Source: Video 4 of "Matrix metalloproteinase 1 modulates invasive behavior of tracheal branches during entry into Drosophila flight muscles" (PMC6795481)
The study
The authors examine how tracheal cells, which form the insect's air-supply tubes, interact with the developing indirect flight muscles of Drosophila pupae, and test what matrix metalloproteinase 1 (Mmp1) does in the tracheal cells.

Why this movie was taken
It is a live comparison, in lateral view, of a control pupa (top row) and a pupa with tracheal-specific Mmp1 knock-down (bottom row, btl>Mmp1 RNAi(2)). The region contains dorso-ventral flight muscles (DVMs) and tracheal branches arising from the lateroscutal air sac. Left column: merge; middle: palm-mKate2 alone (green in merge), driven by btl-Gal4, marking tracheal cell membranes; right: Myofilin-GFP alone (magenta in merge), marking muscles. Confocal z-stacks of about 100 µm were taken every 10 min for 14 h with a 40x objective. The printed clock runs from 00:00 to 14:00 h; imaging starts at 48 h after puparium formation. Scale bar 20 µm.

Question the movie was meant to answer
How do tracheal cells behave relative to the DVMs over this period, in what direction if any, and does this differ between control and tracheal Mmp1 knock-down?

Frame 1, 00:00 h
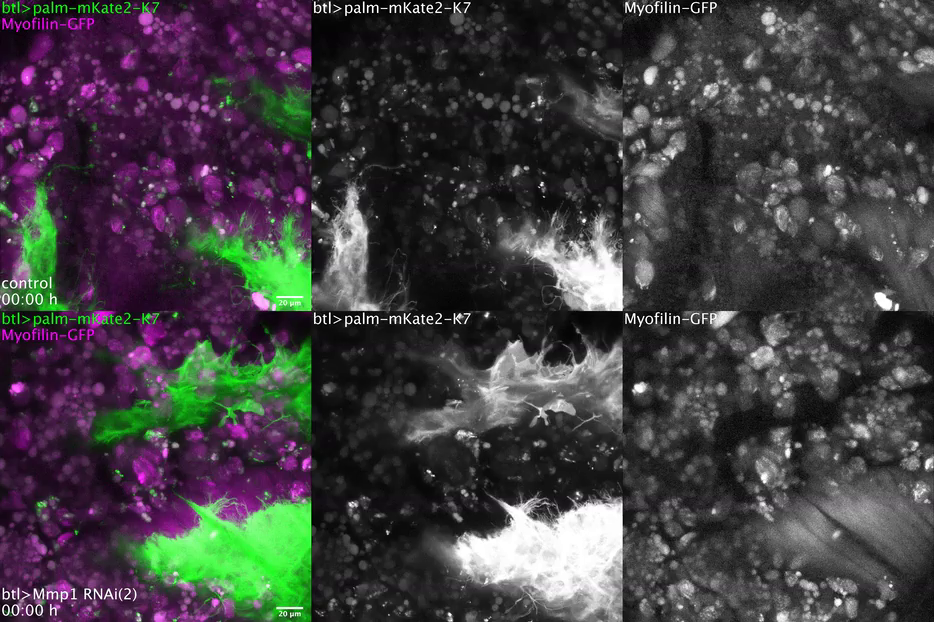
Flight muscle burns oxygen faster than almost any other tissue, so air-filled tubes must reach deep into each fibre. Here, tracheal cells growing from the lateroscutal air sac meet the DVMs, which are still building their contractile apparatus. In other work, muscle-derived FGF (Branchless) draws tracheal cells expressing its receptor, Breathless, and flight muscle branches eventually enter the fibres. Mmp1 is a protease that can cut extracellular matrix and other extracellular proteins. Lowering it only in tracheal cells asks whether they need it to advance over or into muscle.

At 48 h after puparium formation, tracheal cells are already at the DVMs in both animals. palm-mKate2 shows broad, overlapping membrane masses fringed with fine, filopodia-like extensions, as expected of cells exploring their surroundings. A control strand also sends a process roughly 35 µm into the gap between muscles, so probing is not yet confined to muscle. The knock-down cells carry protrusions too, so reduced Mmp1 has not abolished them. Their lower mass overlies an obliquely running DVM with diffuse Myofilin-GFP; control muscle is fainter. The rounded bodies between tissues are probably loose fat body cells and blood cells, partly autofluorescent.

The knock-down's larger tracheal area may simply reflect differences in mounting, depth or stage. One projected frame cannot reveal direction of movement, or separate cells on the muscle surface from cells inside it.

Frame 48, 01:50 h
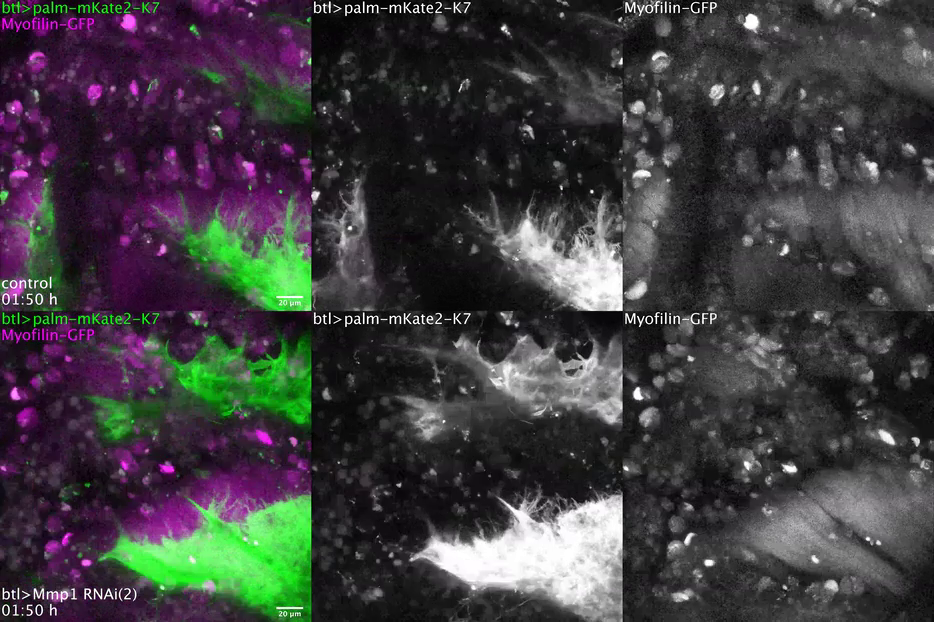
Tracheal cells in both animals are extending their fronts, mostly by pushing thin processes ahead of a slower-moving cell mass. In the control, the mass on the lower DVM now bears longer, more numerous filopodia, reaching roughly 25 µm farther across the muscle. Meanwhile the long processes that control cells had sent into the gap between muscles come and go from frame to frame and are almost all gone by 01:50 h. Cells therefore seem to try several directions and keep those that meet muscle, although some processes may have left the imaged depth. The neighbouring strand also thins and dims, through retraction or a change in depth.

In the knock-down, the leading lobe sharpens from a blunt, blurred front into a point, with a net advance of about 30 µm, though better focus may exaggerate this. The upper knock-down sheet forms smooth arcs between anchored points, which suggests membrane under tension, and its leading tuft becomes more weakly connected to the main sheet. Cells with less Mmp1 therefore still remodel and advance, with no clear directional difference yet.

Myofilin-GFP now outlines DVMs more clearly as overlying rounded cells thin out. Muscle growth and protein build-up may contribute, but clearer optical access is an equally good explanation.

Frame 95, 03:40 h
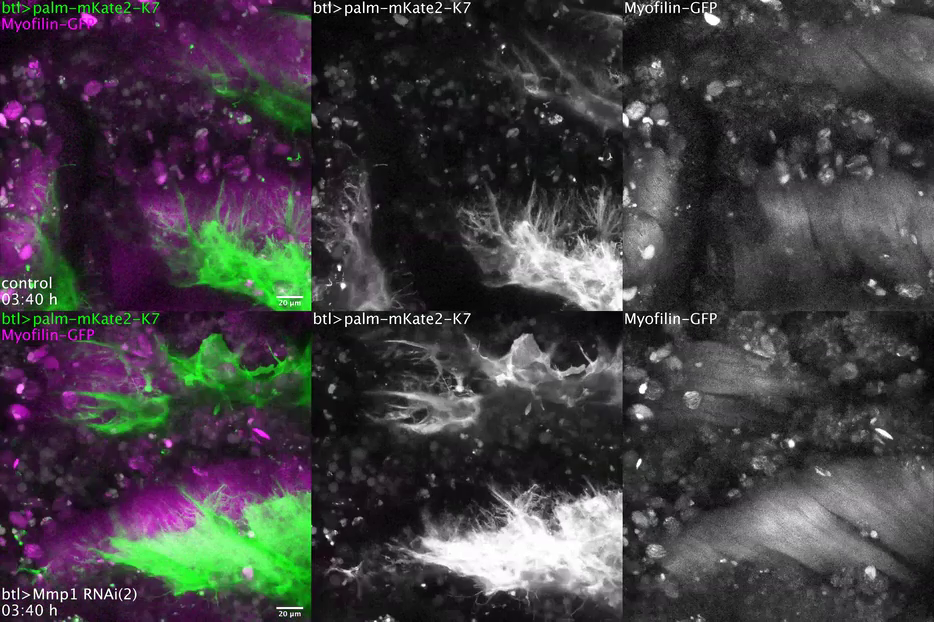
Tracheal cells in both animals keep building protrusions on muscle, so this is a phase of probing and branching. The control's main bodies hold nearly still. Filopodia from its lower mass form a denser, roughly parallel fringe across the DVM, and the mass resolves into a mesh of membranes, probably overlapping branches. The neighbouring control strand now bears feathery processes above a broader base, so its earlier dimming was more likely a depth effect than lasting retraction.

In the knock-down, the single point of the lower lobe splits into several fine tips, the farthest about 20 µm ahead. From about 02:10 h a separate, branched process appears beyond these tips, on a shaft that comes from outside the field, so this end of the DVM is probably approached from a second source. The upper tuft fans into long fingers pointing roughly along the striations of its DVM, while the sheet behind it, off the visible muscle, loses nearly half its area (from about 5,000 to 2,700 µm²). Membrane is thinning there or leaving the imaged depth.

Protrusion and branching therefore persist with reduced Mmp1; invasion is still untested. Myofilin-GFP now shows lengthwise striations, especially in the knock-down, consistent with bundled myofibrils; clearer optical access could contribute.

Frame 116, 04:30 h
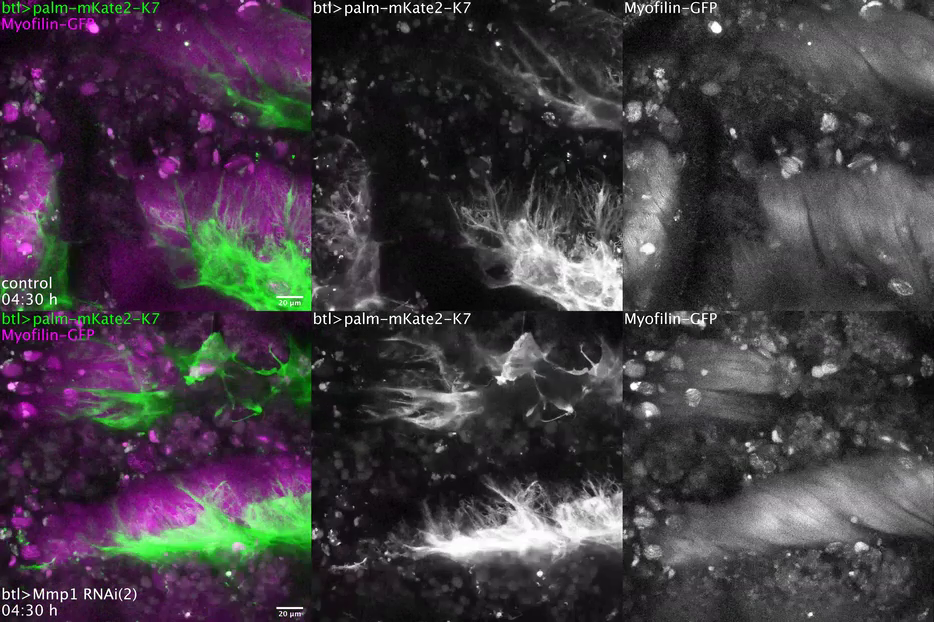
Tracheal cells in the two animals now differ in how their main bodies are remodelled, while both keep their processes on muscle. In the knock-down, the broad lower sheet narrows to a band along the DVM edge, most sharply in the last 10–20 minutes. Its tip stays in place and its fringe still crosses the muscle. The side away from muscle may be withdrawing, perhaps because adhesion or guidance favours the muscle-facing side. However, the nearby muscle edge recedes too, so tissue movement or a change in imaged depth could explain much of this.

The upper knock-down sheet breaks into strands and a thin, dangling process, fitting the earlier idea of tension. Its tuft stays on the DVM, with fingers lying more parallel to the striations.

Control cells keep their front nearly still. Their mass opens into a clearer mesh, and the neighbouring strand forms a fine network over its DVM, suggesting continued branching. Whether any process has entered muscle remains unresolved.

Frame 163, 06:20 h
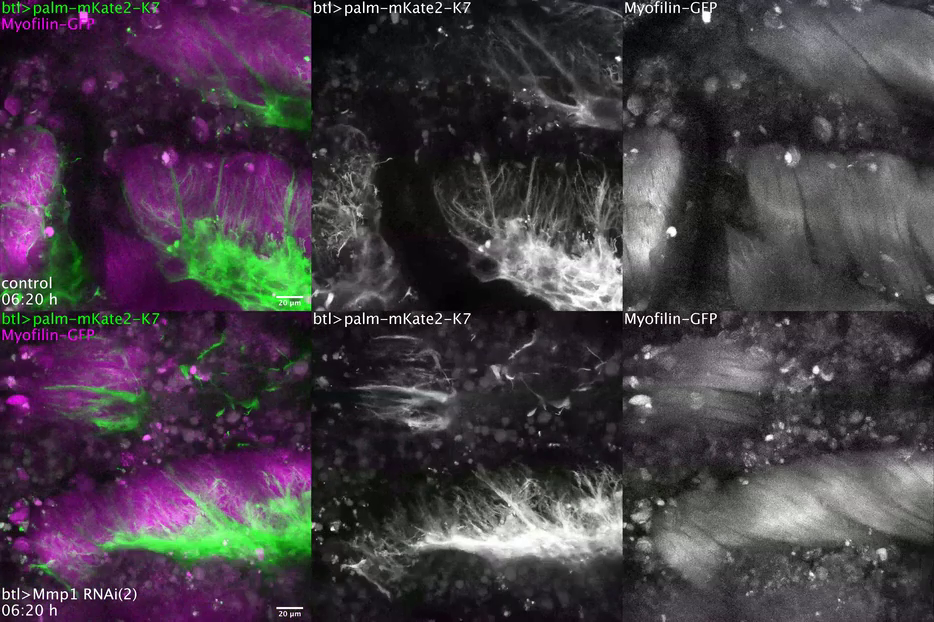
Tracheal cells in both animals are now driving slender branches along muscle while their main bodies stay almost in place. In the control, branches from the lower mass lengthen gradually until the leading ones nearly span the DVM, and the outermost curve around its end. Two thicker branches, one on each of the larger DVMs, coincide with dark clefts in Myofilin-GFP. They probably run in grooves between fibres, where muscle could guide them, although a projection cannot show whether they enter a fibre. The neighbouring strand sends out more fine tips.

Knock-down cells use similar routes: the thick branch of the upper tuft lies over a cleft in its DVM, and the stout oblique branch on the lower DVM runs in line with another. This branch also advances, by at least 10 µm. Loss of Mmp1 has therefore not prevented cells from following fibre boundaries. Fine branches spread over the newly visible tapered end and close on the separate process waiting there, whose shaft now runs obliquely along the muscle edge. The upper off-muscle sheet shrinks to isolated strands, while the tuft persists on its DVM. This supports preferential retention of muscle-contacting membrane, though loss from the imaged depth remains possible.

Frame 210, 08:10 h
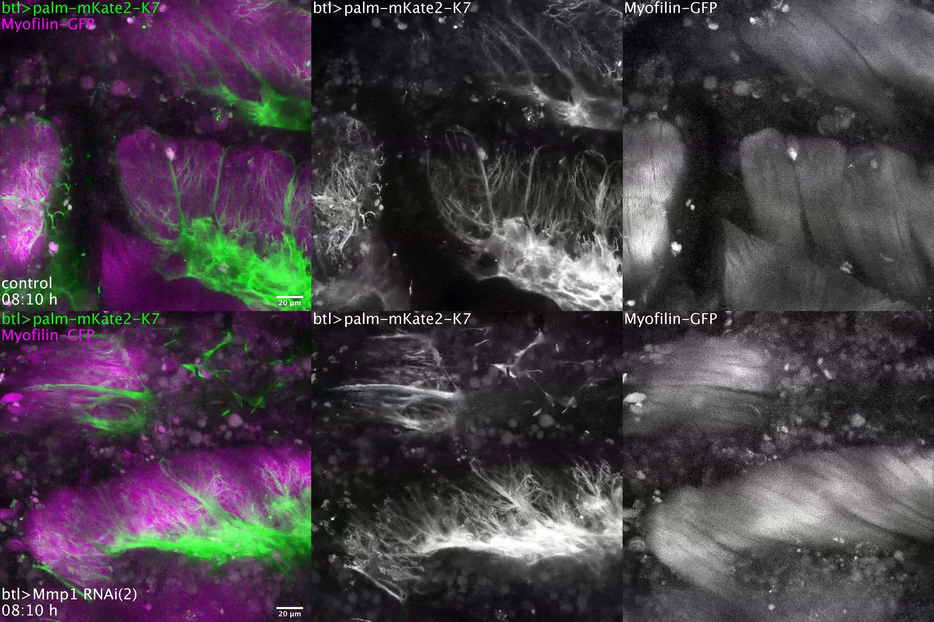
Tracheal cells in both animals are bringing their leading branches to the fibre ends while finer ones multiply behind them. One thick branch in each animal, on the control's lower DVM and the knock-down's upper DVM, gains roughly 15–20 µm, so advance has not stopped. In the control, thick branches stay in the Myofilin-GFP clefts as their ends and thinner branches begin to arch over rounded fibre ends, outlining individual fibres. This strengthens the view that grooves between fibres serve as tracks. The parent mass stays put. On the neighbouring DVM the fine network spreads, although the tracheal body below it fades, perhaps through a change in depth, and short twigs project off this muscle into the gap.

Knock-down cells also keep spreading: feathery tufts cover the lower DVM, a fine mesh becomes clearer over its rounding end, and the straight process along its edge lengthens to about 50 µm. The upper tuft opens into separate strands running mostly along the striations. Contrary to the earlier trend, off-muscle strands now persist and change shape rather than shrinking further. Together with the control's off-muscle twigs, this weakens the case for selective retention on muscle.

Reduced Mmp1 still permits spread over muscle. The projection cannot show whether branches enter fibres, so any role in invasion remains open.

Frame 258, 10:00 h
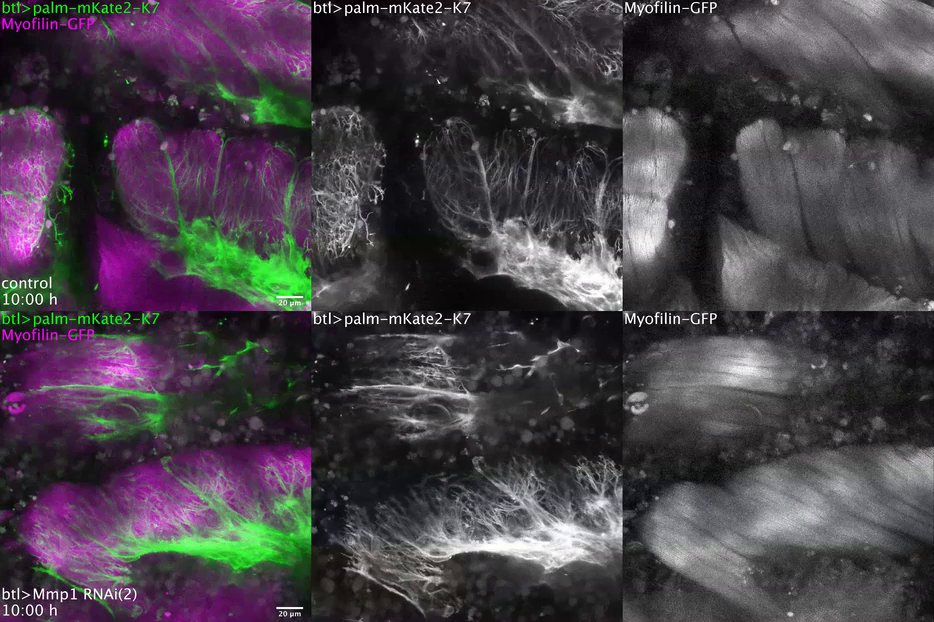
Tracheal cells in both animals are filling in their networks, and new branches also reach muscle from other sources. In the control, the thick branches remain in the Myofilin-GFP clefts, thin twigs between them become more distinct, and the neighbouring DVM's network becomes a denser mesh, which points to continued side-branching, helped by clearer access. At the far end of the upper control DVM, a brush of short fingers grows in from beyond the field, away from the tracheal mass at this muscle's lower edge, so this DVM is probably supplied from more than one side. An off-muscle twig beside the neighbouring DVM roughly doubles in length to about 30 µm.

In the knock-down, a similar mesh spreads over the rounded end of the lower DVM, and the straight process along its edge is joined by roughly parallel ones. The upper tuft separates further, with cross-linking twigs between strands. Its base shifts by about 12 µm with the muscle end, and control fibre ends also move out by about 6 µm while the mass stays put. Flight muscles are known to lengthen after 48 h (PMC7815313), so attached branches are probably carried or stretched by growing muscle.

Reduced Mmp1 leaves branching active. The knock-down's bushier pattern is suggestive, but muscle orientation differs and entry into fibres remains untested.

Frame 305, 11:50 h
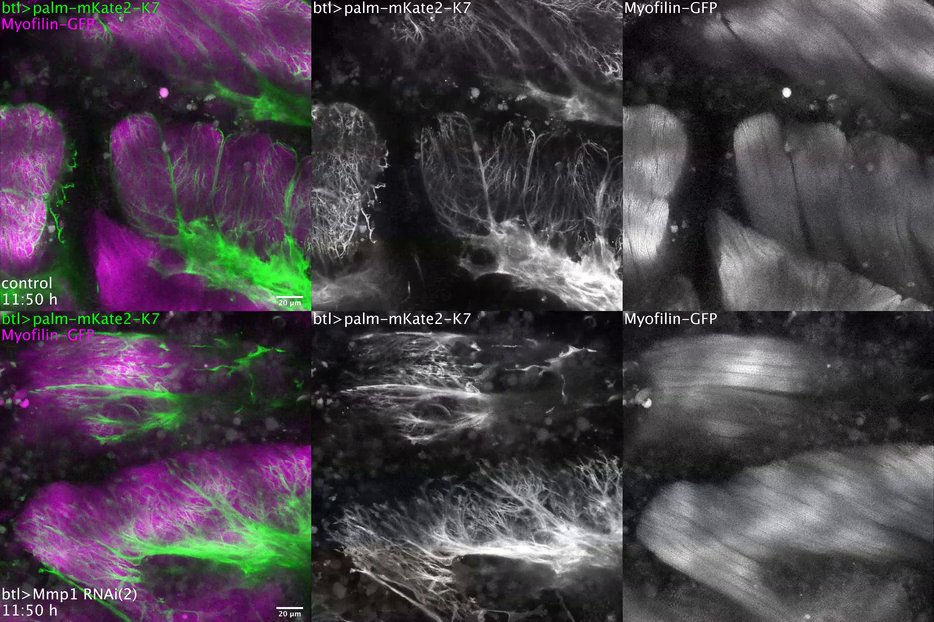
Tracheal cells in both animals keep adding terminal branches along trunks whose routes are now fixed. In the control, thick branches stay in the clefts, but the fibre ends they reach are now being colonised: hooked twigs sprout from the thick branches' tips and bend back toward muscle, and in the outermost 10 µm of the lower DVM the area holding fine branches rises from about 13% to 23%. The brush on the upper DVM spreads into more fingers. The mesh on the neighbouring DVM changes little.

Knock-down cells remodel mainly at the tapered end of the lower DVM, where parallel processes gradually lengthen and multiply, mostly following the striations, while tree-like tufts become more sharply branched. The upper tuft's base moves another 14 µm or so with the muscle end, strengthening the case for attachment to muscle that is growing or shifting. An off-muscle strand also gains a longer, continuous side process, so contact with muscle is not needed for tracheal protrusion.

Reduced Mmp1 still does not prevent branching or alignment with muscle. Late branching is not peculiar to the knock-down, since the control shows it too. Clearer optical access may exaggerate both, and entry into fibres cannot be judged here.

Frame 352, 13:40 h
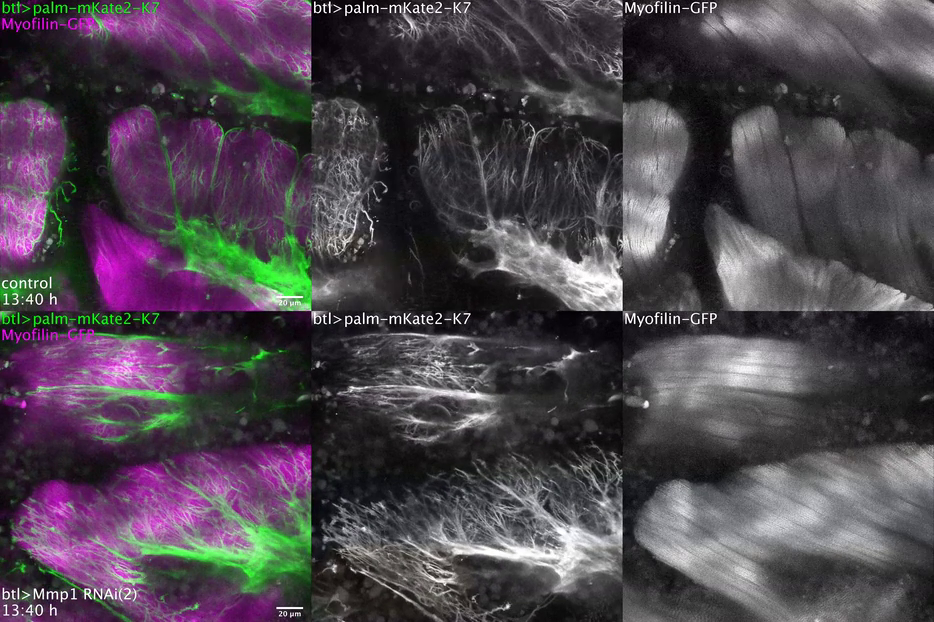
Tracheal cells in both animals keep their main routes and go on dressing the fibre ends with fine branches, about 62 h after puparium formation. In the control, thick branches stay in the Myofilin-GFP clefts, and the hooked twigs at their tips lengthen into small crowns that curl back over the fibre ends. As the muscle ends creep outward, the branches keep pace, which fits attachment to lengthening muscle. The brush on the upper DVM and the neighbouring network near it fill the space between them.

Knock-down cells make gradual, local changes. The processes on the tapered end of the lower DVM become denser and clearer along the striations, and many of their tips look thickened. A long, thin process becomes more distinct along the upper DVM's edge. Muscle outlines also sharpen, so better optical access may contribute. The off-muscle strand persists without fading, so it is stably supported even away from visible muscle.

Overall, cells in both animals spread from trunk-like masses along muscle, joined by branches from beyond the field, then branched finely in place. Reduced Mmp1 did not block this spread or reverse its direction. The animals' different muscle orientations limit finer comparison, and a role in entering fibres would need depth-resolved sections to test.

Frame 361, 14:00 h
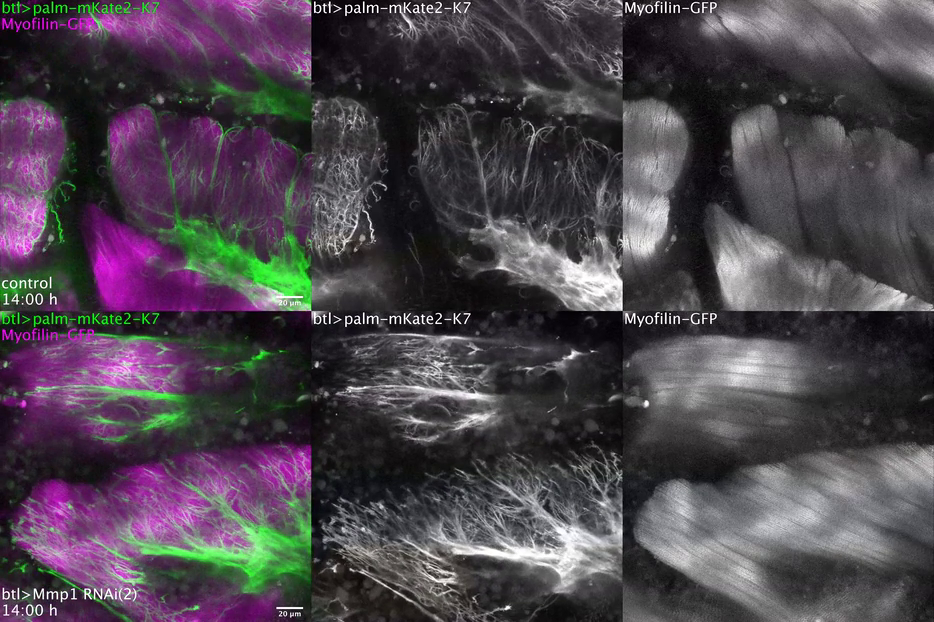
Tracheal cells in both animals hold their networks almost unchanged over these last 20 minutes, the final two imaging intervals. Control trunks stay in the Myofilin-GFP clefts, twigs still arch over the same fibre ends, and the mesh on the neighbouring DVM persists. In the knock-down, the upper tuft, the branched tufts on the lower DVM and the off-muscle strand also stay in place, with only slight shifts among the finest tips. The muscles keep their outlines too. Branches are probably anchored to muscle or its matrix, but so short a time cannot show that growth has ended.

Across the 14 h, tracheal cells in both animals spread outward along the DVMs from their parent masses, then filled in fine branches. Lowering tracheal Mmp1 thus neither stopped this spread nor changed its direction, though RNAi may leave some protein. It could still affect how fast branches advance, how their tips are organised, or how they enter fibres. One animal of each kind in projection cannot settle the first two, and this view cannot resolve the third.

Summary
Flight muscle needs abundant oxygen, so tracheal cells from the lateroscutal air sac branch among the DVMs while the fibres are still maturing, probably drawn by muscle-derived FGF. At 00:00 h (48 h after puparium formation), tracheal cells in both animals were broad membrane masses with fine filopodia, some reaching into gaps between control muscles and lost by 01:50 h. By 03:40 h denser processes lay on muscle. By about 06:20 h leading control branches nearly spanned a DVM, and thick branches in both animals followed Myofilin-GFP clefts, probably grooves between fibres. Knock-down sheets narrowed or broke into strands between 01:50 and 06:20 h, partly perhaps through a change in depth, while tufts persisted on muscle. By 08:10 h branches arched over control fibre ends, and from 10:00 h hooked twigs filled those ends as the knock-down's tapered DVM end gained dense parallel branches. Muscle ends moved outward and branches kept pace, which fits muscle growth. Networks changed little in the last 20 minutes.

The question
The movie answers this partly. Tracheal cells in both animals extend directionally, from masses at DVM edges or ends outward along muscle, often with the fibre axis, then branch finely in place (00:00, 03:40 and 08:10 h for spreading; 11:50 and 14:00 h for filling in). Extra branches enter from beyond the field at the control's upper DVM and the knock-down's tapered DVM end. Mmp1 knock-down neither blocks nor reverses this, and knock-down branches also follow clefts. Leading thick branches advanced at roughly 6–8 µm/h in both between 01:50 and 06:20 h, so no speed difference shows here. Knock-down branches look bushier, but with one animal each, different muscle orientations and changing optical access, I cannot assign that to Mmp1. In the companion dorsal movie, however, knock-down branches left much more of the DLMs bare at 14:00 h than control branches did, so slower or poorer invasion remains likely enough to test. Projections cannot show entry into fibres.

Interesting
First, a control muscle beside the main tracheal mass, clear from about 05:30 h, stays almost free of branches through 14:00 h. It may attract tracheal cells less or be supplied from elsewhere. Confidence is moderate, since branches could lie outside the imaged depth. Deeper stacks and a Branchless reporter would test this.

Second, control branches hook back at rounded fibre ends (mainly 10:00–14:00 h), yet twigs beside the neighbouring DVM grow about 30 µm into the gap and persist (08:10–14:00 h). Muscle therefore does not hold every branch. Local cues or matrix may decide. I am fairly sure of the shapes, but not the cause. Labelling laminin and collagen IV, or disrupting tracheal integrins, would help.

Third, many knock-down tips at the tapered DVM end look swollen at 14:00 h, and the companion close-up of DVM branches shows a broader, more splayed knock-down tip than the slender control one. Mmp1 may help organise growth tips, or the tips may be seen end-on. Confidence is low. Faster imaging of single labelled cells at matched depth, with a second RNAi line and Mmp1 rescue, would test this.

